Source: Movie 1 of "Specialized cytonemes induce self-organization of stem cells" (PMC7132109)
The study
The authors mix mouse embryonic stem cells (ESCs) with trophoblast stem cells (TSCs), which can self-organize into embryo-like structures when cultured together, and follow single cells by time-lapse imaging. Elsewhere they test the role of Wnt signals using inhibitors, knockout cells and beads coated with Wnt proteins.

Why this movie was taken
It is an example of one ESC and TSC filmed near each other in co-culture; the text cites it for the basic description, with no inhibitor mentioned. Magenta is the ESC, expressing the F-actin reporter Ftractin-mRuby3, which makes fine structures at the cell edge visible. Green is the TSC, constitutively expressing eGFP. The fluorescence is overlaid on a grey image that appears to be transmitted light; overlapping or very bright signal can look white. Single panel; maximum intensity projection of a confocal Z-stack. White scale bar 20 µm. 35 frames; the time between frames is not stated and no clock is printed.

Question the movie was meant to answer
How do a single ESC and a nearby TSC behave in relation to each other over time?

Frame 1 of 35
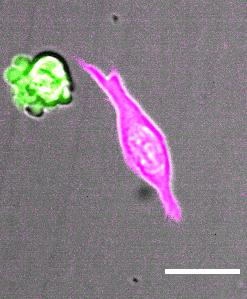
Two stem cell types that cooperate in embryo-like structures are paired here as single cells. The ESC represents the epiblast lineage, which forms the embryo proper, and the TSC represents the trophectoderm lineage, which contributes to the placenta. In other work, Wnt/β-catenin signalling supports ESC self-renewal, and Wnt proteins, being lipid-modified, act mostly at short range. In several tissues they are delivered or received on thin actin-based protrusions. The movie asks whether an ESC reaches for, contacts and keeps hold of a nearby TSC, and Ftractin-mRuby3 reports the F-actin that would build such protrusions.

At the start the ESC is attached and polarized along one axis, a spindle about 50 µm long with its nucleus in the swollen middle. The end nearer the TSC is forked, and its longer branch tapers to a faint tip only a few micrometres from the TSC, with no clear contact. The opposite end is a blunter process, probably an adhesion or a trailing tail. The TSC is rounded and covered in eGFP-filled blebs, where pressure probably pushes membrane off the actin cortex; weak attachment or stress could explain this. One frame cannot show whether the ESC is targeting the TSC or merely happens to point that way.

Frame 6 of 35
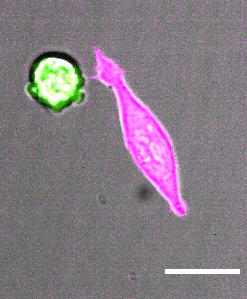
The ESC is probing its surroundings from both ends while its body barely moves, so this is protrusion turnover rather than migration. Toward the TSC, the forked process shortens to one blunt tip by frame 4. It then puts out a thin branch and by frame 6 has spread into a broad, F-actin-rich sheet with two fine spikes. Branched actin probably drives the sheet and bundled actin the spikes. One spike points at the TSC and ends about a micrometre or two short, with no resolved contact; the other points past it.

The far end also fans out, extends sideways spikes in frame 4, then withdraws to a rounded stub. It is therefore not simply the trailing tail I suggested, and probing is not yet exclusive to the TSC side.

The TSC's blebs shift from side to side and are few by frame 6, consistent with an active, contractile cortex on a weakly attached cell. The rounded TSC also rolls or slips among its blebs and ends about 4 µm nearer the ESC with no visible contact, so the ESC's reach alone does not set the gap. Any later approach has to be judged against this drift.

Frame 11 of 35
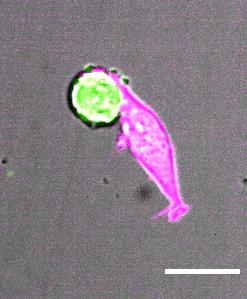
The ESC has caught the TSC and probably reeled it in. Its sheet reaches the TSC's edge in frame 7 and clearly overlaps it in frame 8. The TSC then moves almost 5 µm toward the ESC body by frame 9, and roughly 2 µm per frame afterwards as the two cells press together. That is clearly faster than its drift before contact, which averaged under 1 µm per frame. The ESC's far end stays in place while the reaching process shortens, which fits an anchored cell pulling a weakly attached partner, probably through actomyosin contraction and cadherin adhesion (ESCs and TSCs express E-cadherin equally [PMC9481465]). Continued drift or spreading of the adhesion could contribute.

The contact widens from a tip to the ESC's shoulder, and by frame 11 an F-actin-rich arm curves over the TSC, although projection hides whether it grips or only overlies it. Contact does not end probing: a long spike extends past the TSC in frame 9, and short-lived flank protrusions and far-end spikes follow. Bright spots in the ESC near the contact could be overlapping TSC blebs or ESC vesicles, so they are not evidence of transfer.

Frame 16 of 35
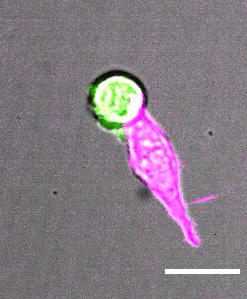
The pair stays joined while its contact is rebuilt from a side-on grip into an end-on one. The ESC's arm has gone from over the TSC by frame 12, so it was a transient extension and not a stable clasp. The TSC bulges along the ESC's flank in frame 14, then shifts onto the ESC's end, where by frame 16 it sits against a slightly concave face about 7 µm wide. Cortical tension and cadherin adhesion could align the cells this way.

The ESC's far end, stationary during capture, now advances: a thin process appears in frame 13, reaches roughly 8 µm further out by frame 14, then thickens, with short-lived side spikes around it. As the near end draws back, the TSC follows by about 6 µm, mostly after frame 13. The ESC is probably starting to tow its partner, although TSC rolling could contribute. Bright spots persist deep in the ESC, away from the contact, which favours its own vesicles or other internal structures over TSC blebs.

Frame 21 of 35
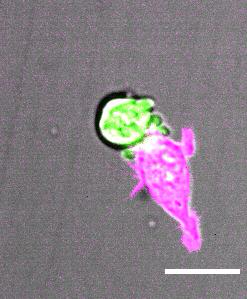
The ESC draws the TSC in again, mainly by shortening itself, so my towing idea looks weaker. The TSC moves about 6 µm toward the ESC, mostly between frames 17 and 20, while the ESC's far tip holds still until it spreads slightly in frame 21. The ESC loses a similar length and becomes stockier. An anchored far end with actomyosin contraction would explain this, pulling the TSC through a contact that holds under load.

That contact broadens to roughly 10 µm. A thin bright band just inside the ESC's end in frame 17 becomes a saturated patch from frame 18. TSC blebs or membrane probably lie over or under the ESC there, but saturation hides how much of the signal is eGFP, and projection cannot show engulfment or transfer. TSC blebs sit beside the contact from frame 17 and flank it on both sides by frame 19. By frame 21 the cell has lost its smooth outline, so adhesion has not calmed its cortex.

The ESC also resumes probing: its old side spike is gone by frame 18, then a shoulder protrusion appears in frame 20 and becomes a blunt lobe by frame 21, with a new spike on the opposite flank.

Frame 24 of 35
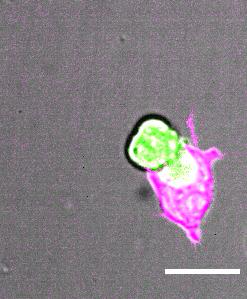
The ESC compacts and shifts sideways with the TSC still attached. It shortens by about 8 µm and widens, while the TSC travels about 10 µm in fairly even steps, so the contact probably bears load. The far tip first withdraws about 3 µm, so its anchorage is looser than I inferred, although it then largely holds.

The ESC's shoulder lobe becomes a broad arm by frame 22, thins and forks in frame 23, then shortens to a stub by frame 24 as the body moves that way. Adhesion of the arm followed by actomyosin contraction could pull the pair sideways, restoring a part for towing. A separate thin spike grows to about 15 µm beside the TSC in frame 23, without clearly touching it, and has lost much of that length by frame 24.

The bright patch beneath the contact grows into one rounded zone about 10 µm wide, flanked by ESC edges, and by frame 24 eGFP is plain within it, while visible TSC blebs dwindle. A large TSC lobe probably lies over, under or pressed into the ESC; this projection cannot distinguish these from engulfment.

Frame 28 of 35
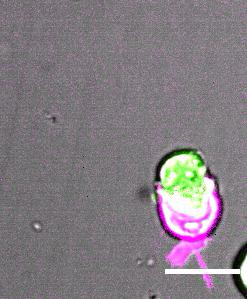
The ESC now cups the TSC and rounds up around it. From frame 25, ESC edges rich in F-actin run up both sides of the TSC, one reaching far along its flank in frame 26 before shortening. After frame 26 the TSC moves about 6 µm toward the ESC's far end, but the ESC's body shifts the same way by about 3 µm, so only about half of this is deeper seating. The ESC body shortens into a rounded cup with its contents squeezed into a crescent at the far side, and its dark new rim suggests it has become taller. Cadherin adhesion spreading the contact, together with cortical contraction, could produce this compaction; early mitotic rounding is another possibility. TSC blebs protrude on both sides in frame 26 but dwindle by frame 28. The TSC still has an exposed cap, so the cupping looks partial, although depth is unresolved.

The ESC keeps probing away from its partner: a far-end process extends in frame 26, shortens, then splits into a sheet and a long spike. A second rounded, eGFP-positive cell, probably another TSC, has come into view near that end since frame 25; the spike passes about 6 µm from it without touching, so attraction is possible but not shown. The ESC's old spike and shoulder stub disappear, so capture has removed some protrusions without stopping exploration.

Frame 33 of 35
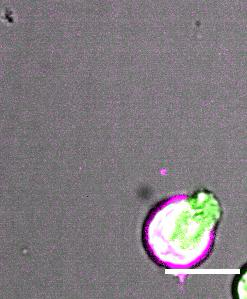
The ESC moves off into its far-end process with the TSC lodged deeper in its cup. Its body advances about 7 µm, mostly by frame 31, while the TSC cap follows by about 11 µm. The process gathers into one trunk by frame 30, then shortens to a stub mainly because the body moves up to its tip, and the long spike thins away. Adhesion of that tip with contraction behind it would explain this, reviving towing.

An F-actin-labelled fragment appears beside the TSC in frame 30 and stays put as the pair departs, probably a remnant of ESC membrane stuck to the substrate; it argues against drift after frame 30.

The eGFP zone reaches the middle of the ESC, and the exposed cap becomes smaller and ragged with blebs. In frame 32 it swings to one flank as the F-actin-rich ESC border spans more of the former contact side. Partial envelopment fits, but projection cannot exclude overlap. The ESC's continued protrusion and movement makes mitotic rounding less likely.

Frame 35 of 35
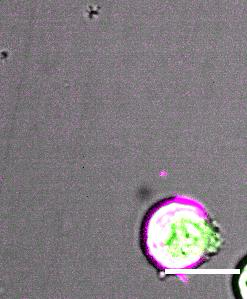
The ESC ends the movie holding the TSC in a deeper, tighter cup, while its body stays nearly in place. The TSC's exposed cap swings about 9 µm around the ESC rim, a little over half of it by frame 34, and shrinks to a ragged, blebbing patch. An F-actin-rich ESC border fills the site it leaves: a faint sheet lies outside the rim in frame 34, and a thick crescent remains in frame 35. The border probably advances by actin assembly and spreading adhesion, though rotation of the pair could also move the cap. The far-end stub persists, so the ESC still appears to be anchored there.

The eGFP zone is now a broad, mottled disc within the ESC outline, reaching from its middle to the exposed cap and leaving a clear margin on the opposite side. Envelopment has become more plausible, but projection still cannot separate it from stacking, and the ragged cap could mean TSC stress.

Overall, this ESC probed, contacted, drew in and retained its partner from frame 8 onward. One pair cannot show whether Wnt guided it.

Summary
The ESC works as an actin-driven, adhesive cell that explores, captures and then wraps or overlies a weakly attached TSC. No frame interval is stated, so times are frame numbers; a later protocol from this line of work images ESC–TSC pairs every 10 minutes [PMC8449058], which would make the movie almost 6 hours long. In frames 1–6 the spindle-shaped ESC turns over sheets and spikes at both ends while the TSC blebs and drifts about 4 µm nearer. The ESC's near process reaches the TSC in frame 7 and overlaps it by frame 8, and the TSC then moves about 9 µm toward the ESC body by frame 11, clearly faster than before. In frames 12–16 the contact shifts from the ESC's flank to its end. In frames 17–24 the ESC shortens and the TSC follows, as expected if actomyosin contraction pulls through a load-bearing, probably cadherin-based contact. In frames 25–28 F-actin-rich ESC edges flank the TSC and the ESC rounds into a cup. In frames 29–33 the ESC moves into its far process, with the TSC still attached and lying deeper. By frame 35 only a ragged TSC cap projects outside the ESC outline. Envelopment is plausible, but stacking remains possible.

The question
The ESC probes with dynamic protrusions, contacts the TSC, draws it in and retains it to the end; the TSC blebs but never visibly reaches out. Frames 1–6 show probing, 7–11 contact and capture, 17–24 retrieval, and 25–35 cupping and retention. Held contact followed by pairing is what that protocol scores as a reactive interaction [PMC8449058]. The movie answers the descriptive question clearly for this pair. It answers only partly how they interact: the pulling force is inferred, and the projection hides the final arrangement. It does not show whether the ESC targeted the TSC, since it also probed elsewhere, or whether Wnt was involved. Pairing is not inevitable: in the paper's Movie 2 an ESC touches a TSC, lets go, and the TSC stays almost in place. Two examples cannot show how often each outcome occurs.

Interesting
First, the ESC may partly engulf the TSC, suggesting entosis-like invasion or clearance of a stressed cell. The cup is clear in frames 28–35, but engulfment is uncertain. Blebbing alone is weak evidence of a dying TSC, because the blebbing TSC in Movie 2 later divides. Z-sections with separate membrane labels, viability and phosphatidylserine dyes, and E-cadherin or ROCK inhibition would test this.

Second, the ESC keeps extending protrusions away from the TSC after capture, including the far-end sheet and spike in frame 28. Contact therefore does not switch off exploration, perhaps allowing further partners to be found. A second eGFP-positive cell sits near that end from about frame 25, but the spike passes it without touching. I am confident of the protrusions, not their purpose. Counting protrusions by direction before and after contact, with solitary ESCs as controls, would test it.

Third, an F-actin-labelled fragment stays behind from frame 30, probably ESC membrane torn off at an adhesion or a migration-related remnant; it lies only 2–3 µm from where the ESC's edge ran along the TSC in frames 26–27. A shed TSC-associated piece is less likely. I am moderately sure of the ESC origin. Membrane and integrin labels, with traction-force imaging, would distinguish these.

